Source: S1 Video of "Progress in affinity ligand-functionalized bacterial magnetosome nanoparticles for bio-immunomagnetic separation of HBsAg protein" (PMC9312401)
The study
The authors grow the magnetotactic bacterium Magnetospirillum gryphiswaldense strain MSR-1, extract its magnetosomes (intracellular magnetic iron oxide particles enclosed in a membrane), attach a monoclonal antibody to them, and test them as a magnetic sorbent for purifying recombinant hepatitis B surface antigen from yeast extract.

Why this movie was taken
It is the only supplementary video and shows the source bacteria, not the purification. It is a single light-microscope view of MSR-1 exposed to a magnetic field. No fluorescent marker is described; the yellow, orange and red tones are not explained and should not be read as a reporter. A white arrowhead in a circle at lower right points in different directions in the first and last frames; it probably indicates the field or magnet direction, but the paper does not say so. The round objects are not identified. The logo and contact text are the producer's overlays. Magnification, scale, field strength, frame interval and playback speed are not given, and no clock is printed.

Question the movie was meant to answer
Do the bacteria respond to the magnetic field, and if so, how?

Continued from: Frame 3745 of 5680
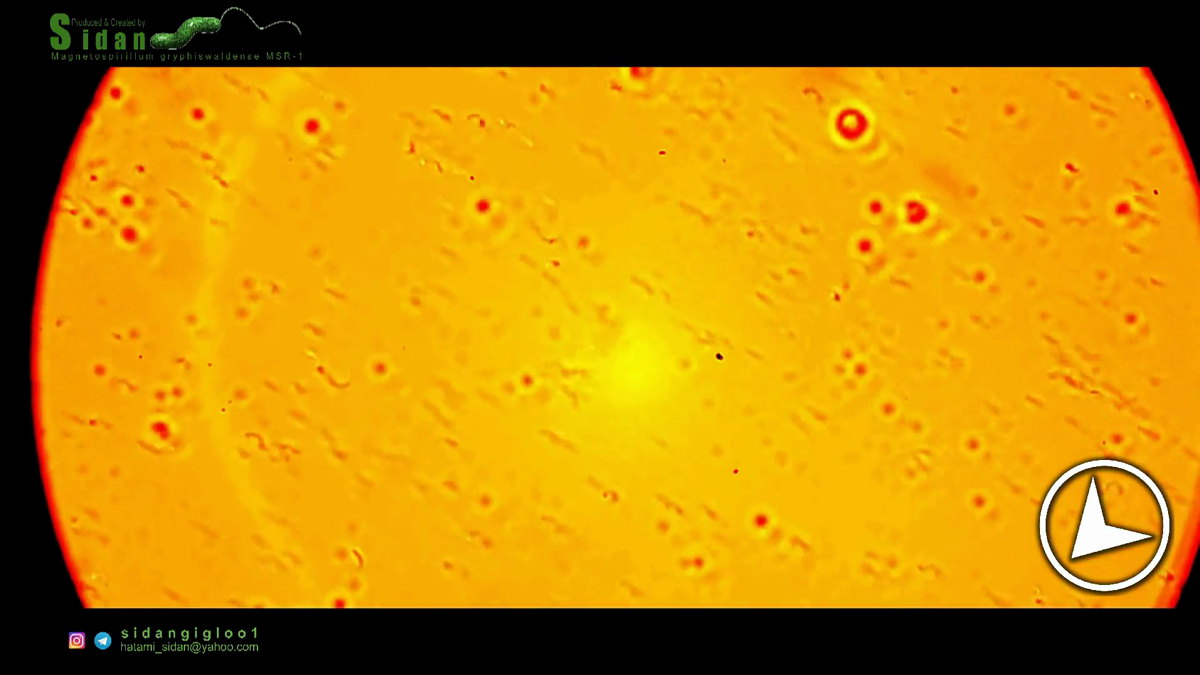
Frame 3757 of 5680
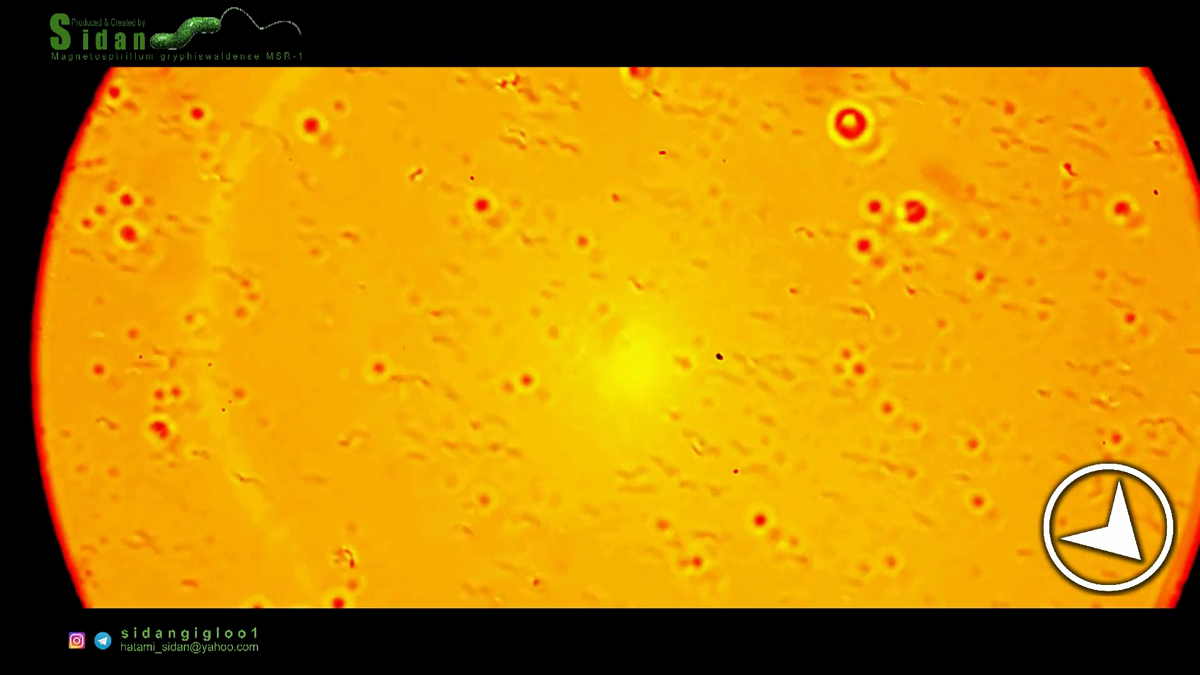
The MSR-1 population completes most of its turn in the same sense: the free threads flatten from roughly 30 degrees to about 20 degrees from level, well aligned throughout. They slow as they approach a shallow diagonal, as expected when torque on the magnetosome chains falls with the remaining angle, although the field's own motion would set the pace too. The round bodies keep their places. The arrowhead now jumps about 80 degrees, to the opposite oblique direction and in the sense the cells were already turning, which supports my view that it lags the field. It still points more steeply than the cells lie, so the symbol probably marks direction only roughly.

Near the right edge, several threads lying nearly end to end along the old diagonal kink, then give way to shorter, separate ones near the new axis, plus one bent thread. Neighbouring chains probably attracted each other along the old axis, and rotation or swimming may have pulled the cells apart. The change is too abrupt to match individual cells, so simple dispersal and replacement remains possible.

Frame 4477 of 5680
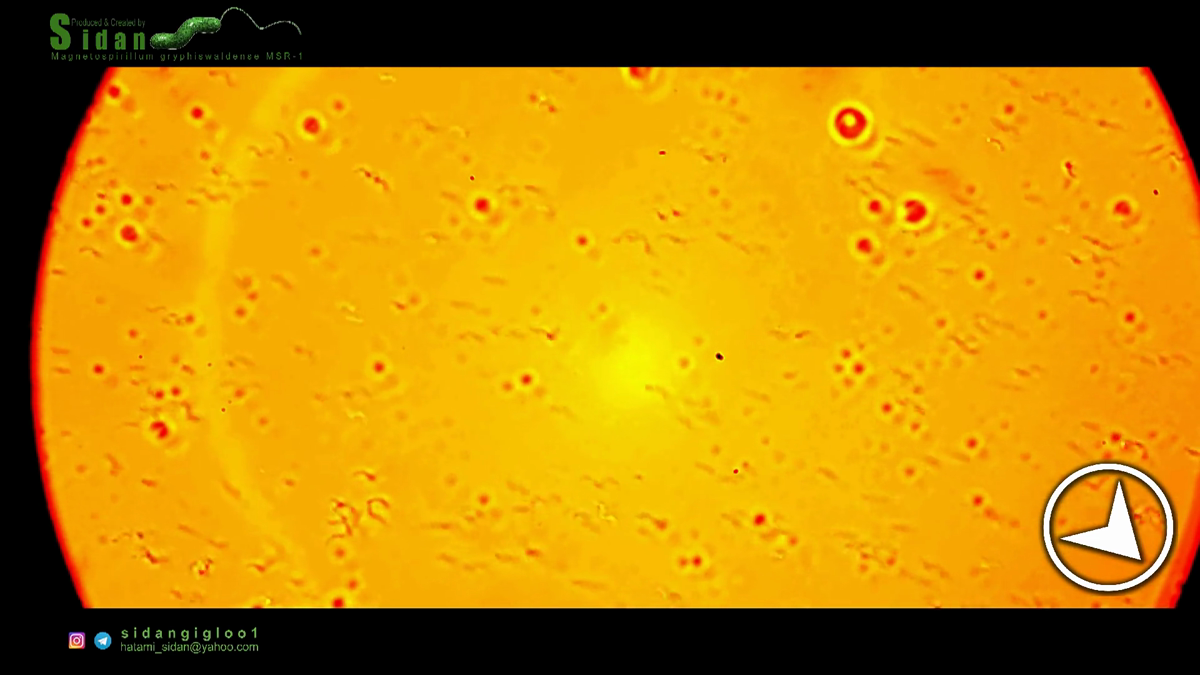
The MSR-1 population has stopped turning and settled on a new axis. Free threads reach a shallow diagonal, about 17 degrees from level, at the start and keep it throughout, leaning the same way as the unchanged arrowhead but about 30 degrees less steeply. The mismatch I noted at the last turn persists, so the symbol more likely marks the field only roughly than lags behind it. Torque on a magnetosome chain vanishes once it lies along the field, so cells should turn only while the field turns and then hold their heading, as here. Along this axis the population again advances toward the arrowhead's side, with no bias across it. The direction of travel has thus followed the symbol through every steady period so far, including a reversal, which a fixed flow would not do; swimming with one dominant polarity fits best.

In the second half, kinked threads gather toward the lower left and end in compact tangles, with another small one near the arrowhead. Since the axis is steady, a turning field is not needed to form them. Collisions, adhesion or attraction between chains probably hold these cells together, and contact leaves some lying across the common axis.

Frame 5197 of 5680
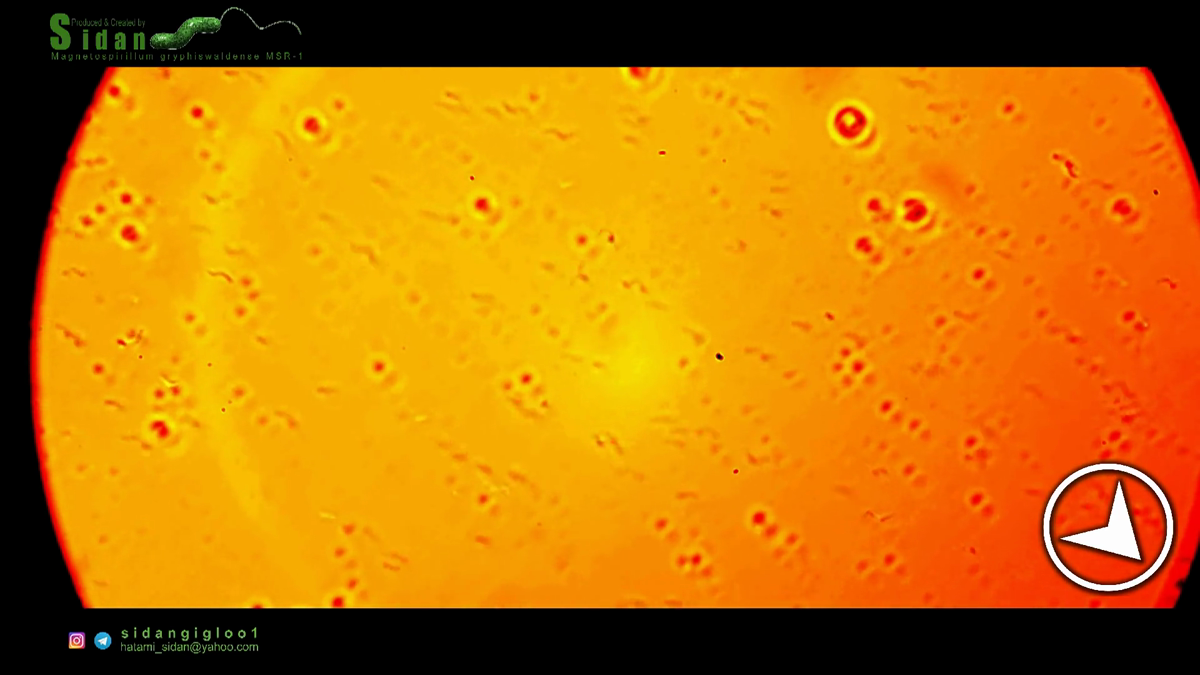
The MSR-1 cells keep the axis they settled on: most free threads still slope gently the same way as the unchanged arrowhead, as expected when magnetosome chains lie in a steady field and feel little net torque. The population continues to advance toward the arrowhead's side while the round bodies stay put.

The lower-left tangle draws in more kinked cells and then travels. From about frame 4740 it crosses the view as one clump, passes close to several round bodies and reaches the arrowhead symbol by about 4960 as a branched knot beside a round body, then passes from view. It covers roughly one cell length in ten frames, slower than the free swimmers, and runs nearly level instead of down their slope. Its cells probably share a polarity, so their thrusts add in one direction although their bodies are tangled; drag and poorly aligned chains could slow and deflect it. Adhesion or magnetic attraction may hold it together. The clump is thus motile and fairly durable, not a brief collision.

Fewer threads are distinct at the end. Spreading shading, probably an illumination change, hides some on the right, but the still-bright lower left is sparse too, so cells may have swum away or out of focus.

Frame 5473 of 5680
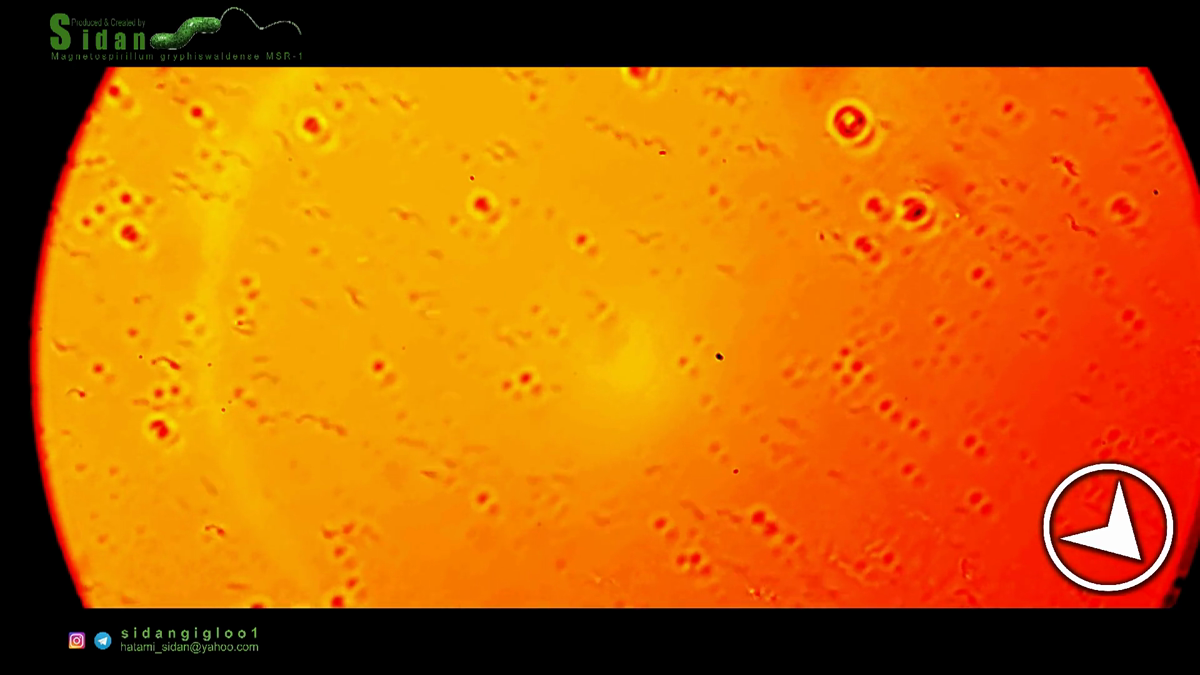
The MSR-1 cells still hold the shallow diagonal axis they settled on, and the arrowhead has not moved. Most free threads keep this slope throughout, with no drift that would suggest another turn. This long hold fits magnetosome chains resting along a steady field, where torque corrects only the small tilts caused by swimming and thermal motion. The cells continue to swim among stationary round bodies, and displacements along the axis still favour the arrowhead's side.

Kinked groups appear near round bodies on the right, including one late in the interval, and leave within a sampled step or so, while the dark tangle near the left edge also goes. Collision or weak chain attraction probably joins these cells; they may then part, or swim off together as an earlier tangle did. Deepening shade hides threads on the right, so their scarcity there does not show that cells left.

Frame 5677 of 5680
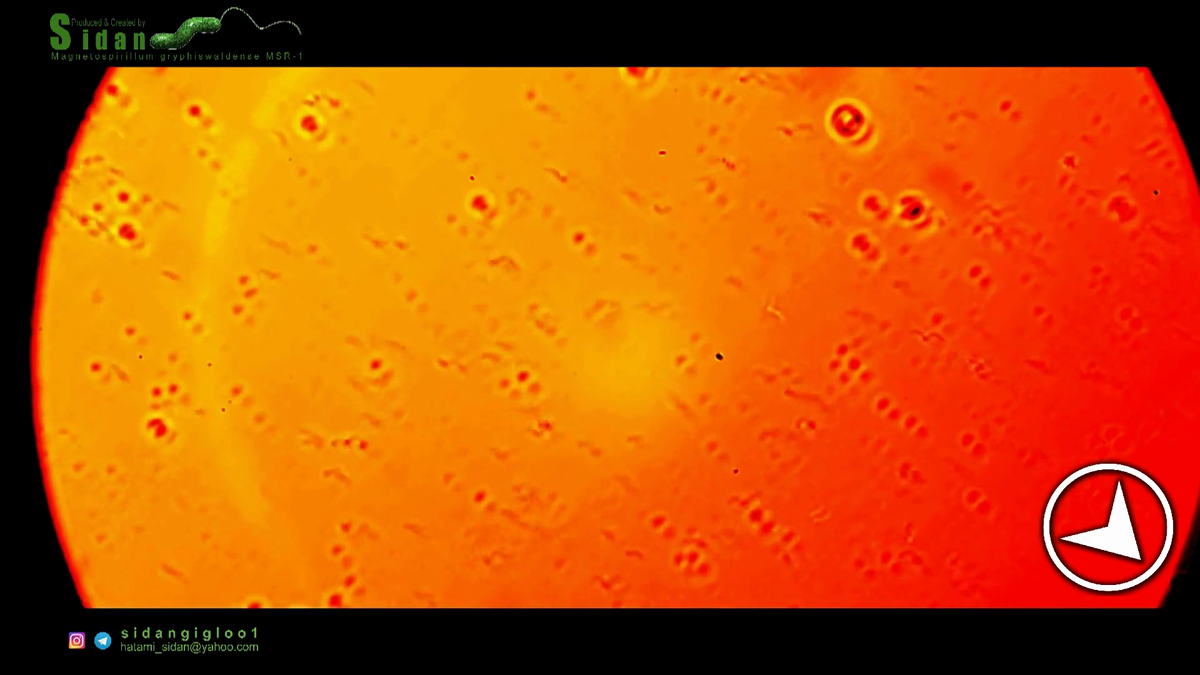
The MSR-1 cells end the movie still sharing the shallow diagonal axis, with the arrowhead unmoved. Their slope stays near 17 degrees while it can be read clearly, less steep than the arrowhead's line, so there is no sign of another turn. The population still advances toward the arrowhead's side among stationary round bodies, and kinked groups on the shaded right side come and go, so swimming and contacts continue.

One thread left of the arrowhead symbol stays steep for most of the interval, across its neighbours' axis. It and a bent thread nearby creep sideways together by only about one cell length, far less than swimmers cover, so they are probably held at a surface, where adhesion outweighs torque.

Overall, the movie answers its question: the cells turn together, consistent with torque on their magnetosome chains, and in each steady period the population travels the way the arrowhead points, as swimmers of one dominant polarity would. It does not show a single cell's U-turn or cells being towed, and without a non-magnetic control it cannot by itself prove that magnetosomes are responsible.

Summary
Magnetospirillum gryphiswaldense cells behave like self-propelled compass needles. In this species, MamK and MamJ hold magnetosomes in a chain along the cell (PMC5059902); a field turns the chain and its cell, while flagella supply thrust. No clock is printed, so times are frame numbers. From frame 1 to about 1040, most free cells lay near the arrowhead's axis and the population advanced toward its tip, by roughly two to three cell lengths in ten frames. The axis was lost at about 1051–1091 and recovered by about 1111, probably because the field was turned. The arrowhead reversed only by 1201, and afterwards the population swam the opposite way. Near 2431 the cells tilted together, then lost their axis by 2461. After a blurred stretch around 2485, they reappeared on a steep oblique axis, held past 3205. From about 3731 they rotated together past upright and by about 3760 had settled on a shallow diagonal, about 17 degrees from level, which they kept to the end. Tangles formed throughout, and some swam across the view as clumps.

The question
The movie answers largely yes. Cells share an axis and change it together: compare frames 1 and 1921 with 3205 and 4477. The population also travels toward the arrowhead in every steady period, with no bias across the axis, and its heading reverses and turns with the symbol. The collective swing at 3731–3760, among round bodies that kept their arrangement, is further evidence for rotation by magnetic torque, although the film may be cut there. No single U-turn or towing was established. The arrowhead matches the cells only roughly and lags them at the turns, so the field's true direction is uncertain. Flow is unlikely, since it would have to turn each time, and without a non-magnetic control the role of magnetosomes remains inferred.

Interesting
1. Tangles can swim. One crossed the view from about 4741 to 4961 at roughly one cell length in ten frames, more slowly and more level than the free cells; two others ran along the axis near 3161–3221. I am confident that they move as units, but not of what holds them: chain attraction, adhesion or both. Compare wild type with magnetosome-free and non-flagellated mutants at several densities and field strengths.

2. Free cells lost their common axis twice, at about 1051–1091 and by 2461, before the arrowhead changed. The second loss began as a shared tilt, so a turning field is likely, perhaps with a weak moment that let swimming and thermal motion scramble the cells. My confidence is moderate, because the field is unmeasured. Turning or switching off a calibrated field while tracking cells would separate these and help estimate each cell's magnetic moment.

3. Most cells seem to share one swimming polarity. In this species the mix of north- and south-seeking cells depends on the field during growth (PMC13154873), so the culture's history may explain the bias. I am confident of the direction, less of the cause, since oxygen was not reported. Track single cells through reversals at known oxygen, with a culture grown in zero field as control.

